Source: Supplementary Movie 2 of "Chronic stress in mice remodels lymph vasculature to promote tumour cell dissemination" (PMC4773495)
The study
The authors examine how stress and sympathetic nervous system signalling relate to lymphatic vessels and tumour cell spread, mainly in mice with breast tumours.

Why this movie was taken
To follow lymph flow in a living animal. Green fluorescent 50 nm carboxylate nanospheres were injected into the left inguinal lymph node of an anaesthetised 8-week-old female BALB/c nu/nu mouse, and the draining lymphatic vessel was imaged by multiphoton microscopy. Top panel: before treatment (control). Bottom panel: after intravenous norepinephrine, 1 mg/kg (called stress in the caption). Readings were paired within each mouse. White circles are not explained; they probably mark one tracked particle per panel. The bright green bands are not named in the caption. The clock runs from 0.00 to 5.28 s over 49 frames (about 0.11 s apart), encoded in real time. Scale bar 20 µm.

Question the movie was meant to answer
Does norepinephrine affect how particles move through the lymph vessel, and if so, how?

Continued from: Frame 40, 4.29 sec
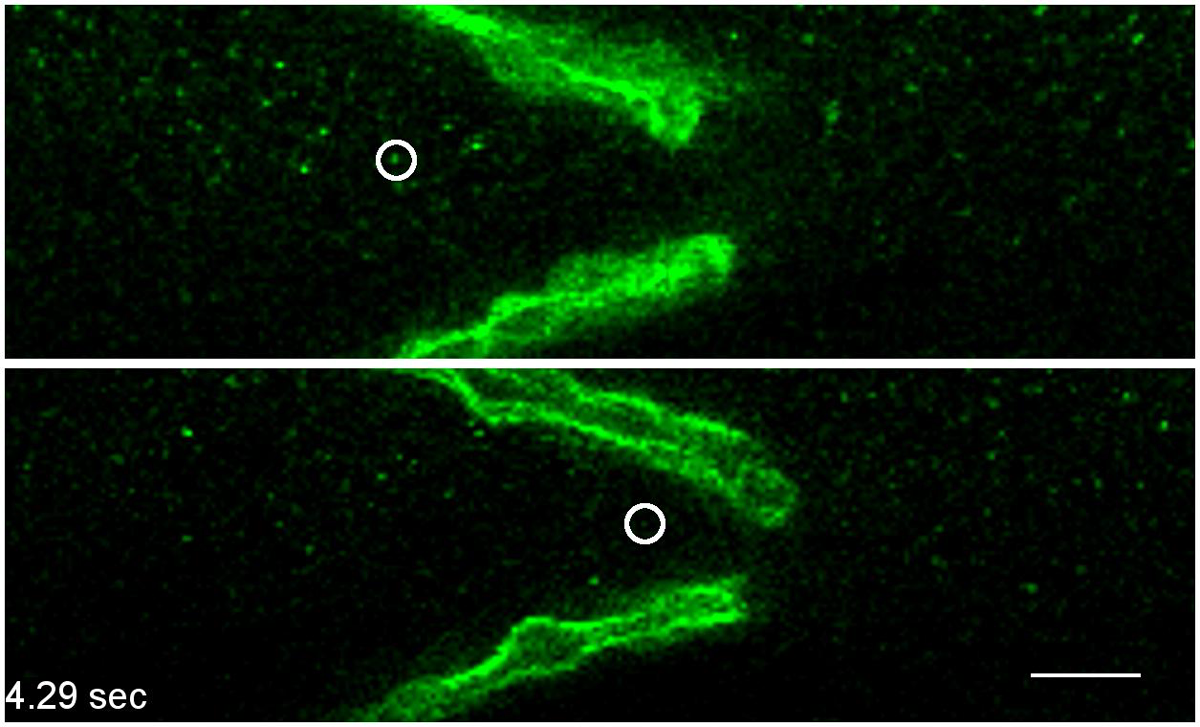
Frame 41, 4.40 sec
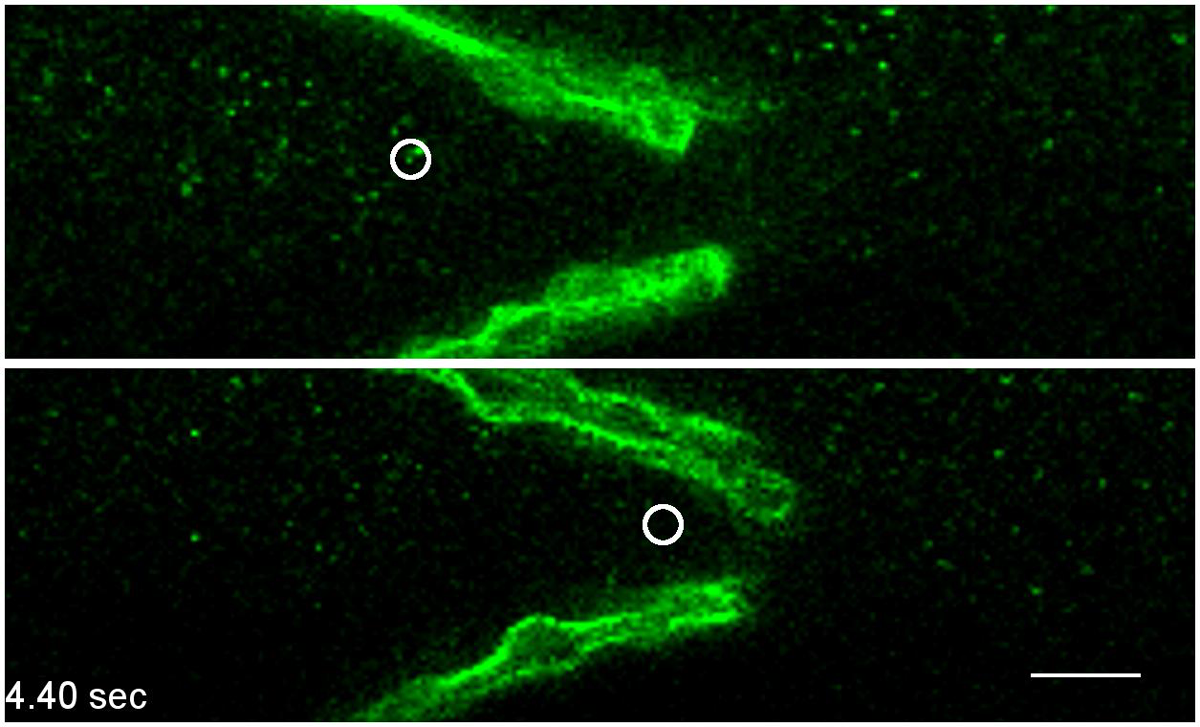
Before treatment, lymph slips further and faster backward as the vessel returns to rest, repeating the reversal at 2.31 s. Both leaflet tips return about 2–3 µm sideways and 1 µm or less upstream, and the valve stays open. Particles further upstream retreat about 6–7 µm (60 µm/s), and a cluster nearer the leaflet tips about 10 µm (90 µm/s), again faster where the channel narrows. That cluster lay some 14 µm downstream of the circled particle and reappears, with the same spacing, in and beside the circle. The circle has therefore changed particles, and its apparent 2.6 µm advance hides a retreat. A third reversal tied to a recoil strengthens the idea that body movement, probably breathing, drives these pulses.

After norepinephrine, lymph flows steadily forward through a still valve. Recognisable particles upstream and beyond the leaflets advance about 1–1.7 µm (9–15 µm/s), while the circle gains 3.3 µm (30 µm/s), still without a discernible nanosphere. Faster core flow is expected in the narrowing funnel, so this again does not isolate a drug effect.

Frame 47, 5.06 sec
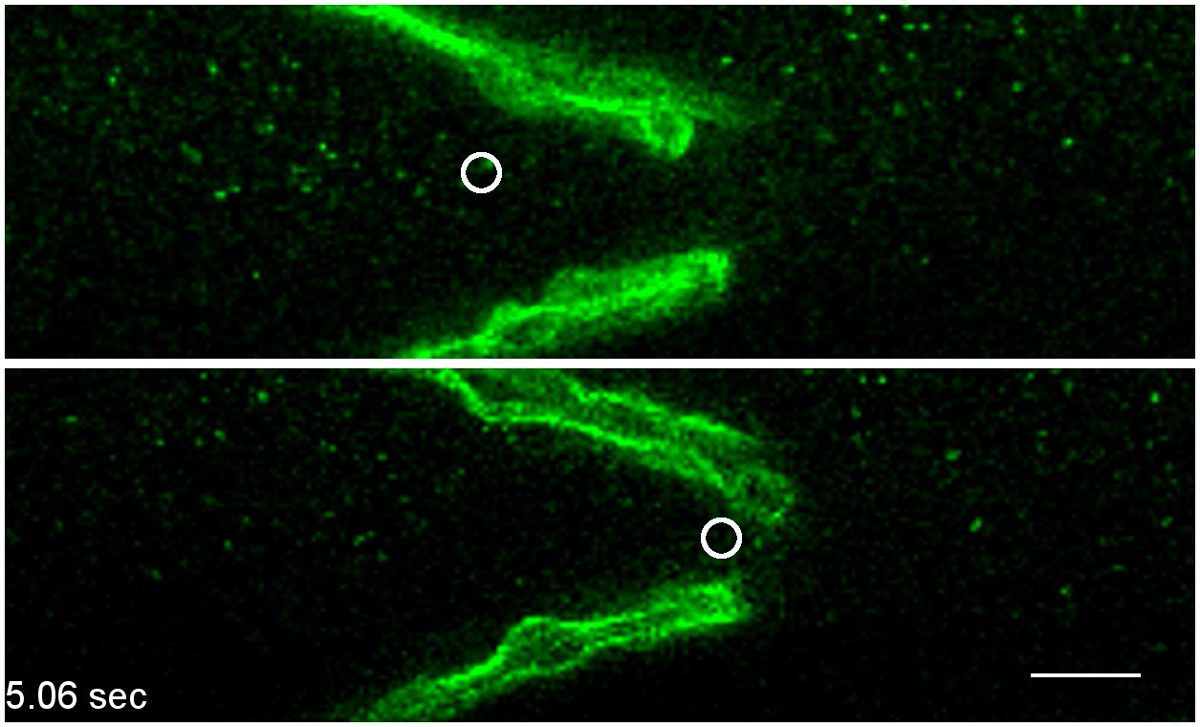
Before treatment, lymph runs forward again through a wide-open valve, so the backflow at 4.3–4.4 s was brief and over by the first step here. The circled nanosphere, visible near the circle's edge throughout, advances about 13 µm in 0.66 s. It holds a steady 18–22 µm/s, then slows to about 15 µm/s in the last step. It also drifts 2–3 µm toward the midline, as expected in a converging funnel. Upstream neighbours slow from about 16 to 9 µm/s, so speed still varies across the lymph stream. As after 2.31 s, forward flow is fastest just after a reversal.

After norepinephrine, the circle advances about 11 µm (16 µm/s) in uneven steps and reaches the leaflet gap, with at best a faint nanosphere inside. Upstream particles slow from about 17 to 6 µm/s, and those beyond the valve average roughly 8–10 µm/s.

Both valves stay open and almost still, so this is lymph flow rather than tissue motion. Speeds are similar in the two conditions, but the control is closer to its last reversal and so nearer its rebound. This stretch therefore gives no sign that norepinephrine speeds lymph flow, and cannot exclude an effect on average.

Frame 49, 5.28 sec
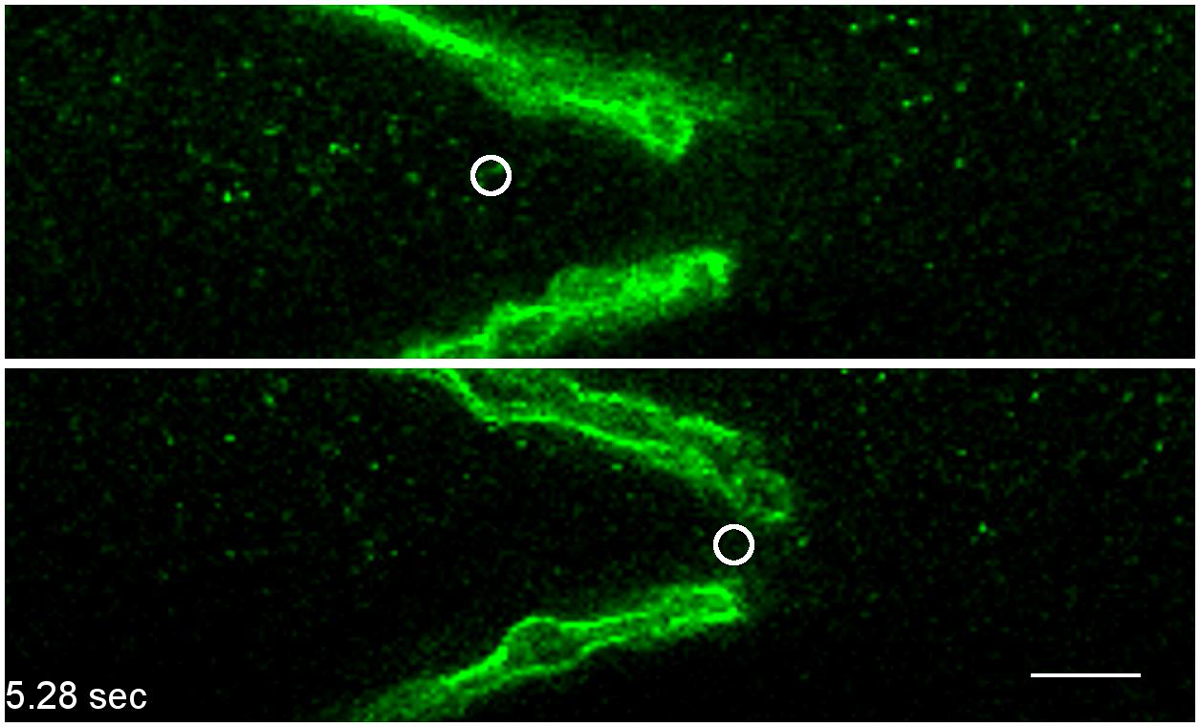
Lymph slows before treatment but still runs gently forward in both conditions, through open valves with almost still leaflets. The control circle gains about 1.5 µm and then nearly halts (8 µm/s overall), while neighbours average around 8 µm/s. After norepinephrine, the circle gains about 2.2 µm (10 µm/s), mostly in the second step, as does a particle beyond the valve. One control tip becomes wedge-shaped again without backflow, so I should not link that shape to reversal.

Summing the steps, the treated circle ends roughly 73 µm downstream of its start and the control about 39 µm. Neither distance is that of one nanosphere. The control circle skipped to other particles during two reversals, so its lymph gained only about 14 µm. The treated circle moved forward through two jolts while visible particles slipped back, so about 50 µm is a better guess. Between body movements, particles move only modestly faster after norepinephrine, about 11 versus 9 µm/s upstream and 9 versus 6 µm/s beyond the valve. Much of the net difference thus comes from smaller and fewer reversals in this clip. No contraction or valve closure was visible, so any drug-driven increase probably reflects altered pressure or pumping outside this field.

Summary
A collecting lymphatic vessel carries lymph away from the inguinal node through what is most likely a one-way valve, whose endothelial leaflets converge downstream. The nanospheres act as passive tracers of the flow. In both conditions the valve stays open throughout, and lymph creeps forward at about 5–15 µm/s, broken by brief reversals. About every 2 s the whole vessel shifts a few micrometres and springs back, and lymph is thrown backward around the recoil. Before treatment this happens at about 0.2–0.3, 2.3 and 4.3–4.4 s, with upstream particles losing roughly 8–13 µm each time. After norepinephrine it happens at about 1.9–2.0 and 3.8–4.0 s, losing about 4–6 µm. Forward flow then recovers and fades toward the next movement, most clearly in the control, which nearly stalls just before 2.2 s and around 3.8 s. No lymphatic muscle contraction or valve closure is visible, so lymph here is probably driven by small pressure gradients and disturbed by breathing. A contraction could easily be missed in 5.28 s: a vessel leaving this node contracted about 6.5 times a minute in another mouse study (PMC4785392).

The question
The movie answers this partly. From 0.00 to 5.28 s, the treated circle advances about 73 µm and the control about 39 µm (14 versus 7 µm/s), suggesting that norepinephrine speeds particle transport. The circles do not follow single particles, however. The control circle changes particles at 2.31 and 4.40 s, and the treated one, whose nanosphere is rarely visible after 1.4 s, moves forward while its neighbours slip back. Allowing for this, net transport is nearer 14 µm before and perhaps 50 µm after treatment. Between body movements the gain is modest: particles average about 11 versus 9 µm/s upstream of the valve and 9 versus 6 µm/s beyond it. The rest comes from smaller reversals, and from the clip containing three before treatment but two after. Both conditions are single recordings with different channel widths and perhaps depths, so the direction is supported, but not the size or the mechanism.

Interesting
First, the leaflet gap is about 15–17 µm before treatment and 9–13 µm after norepinephrine, depending on where the edge is drawn, and is narrower throughout the movie. The difference is clear, but its cause is uncertain: raised tone, or a different optical plane. A narrower channel could raise particle speed without more lymph being transported. Volume stacks of the same valve, with velocity profiles and vehicle controls, would separate these.

Second, each body movement drives lymph back through an open valve at up to 100–145 µm/s, about ten times the forward speed, without closing it. Valves biased open are known to let some backflow pass (PMC6650476). The reversals are smaller after norepinephrine, which could mean a stiffer vessel, a stronger forward pressure, or simply a smaller breath. I am confident of the reversals and their timing, less of breathing as the cause. Recording respiration, or changing ventilator rate, would test this.

Third, the leaflets are much brighter than the lymph, often with paired outlines. Nanospheres may stick to or enter valve endothelium, which could matter for how tumour cells lodge there. This is a guess, since collagen or autofluorescence could contribute. Sphere-free controls, spectral imaging and endothelial staining would distinguish them.

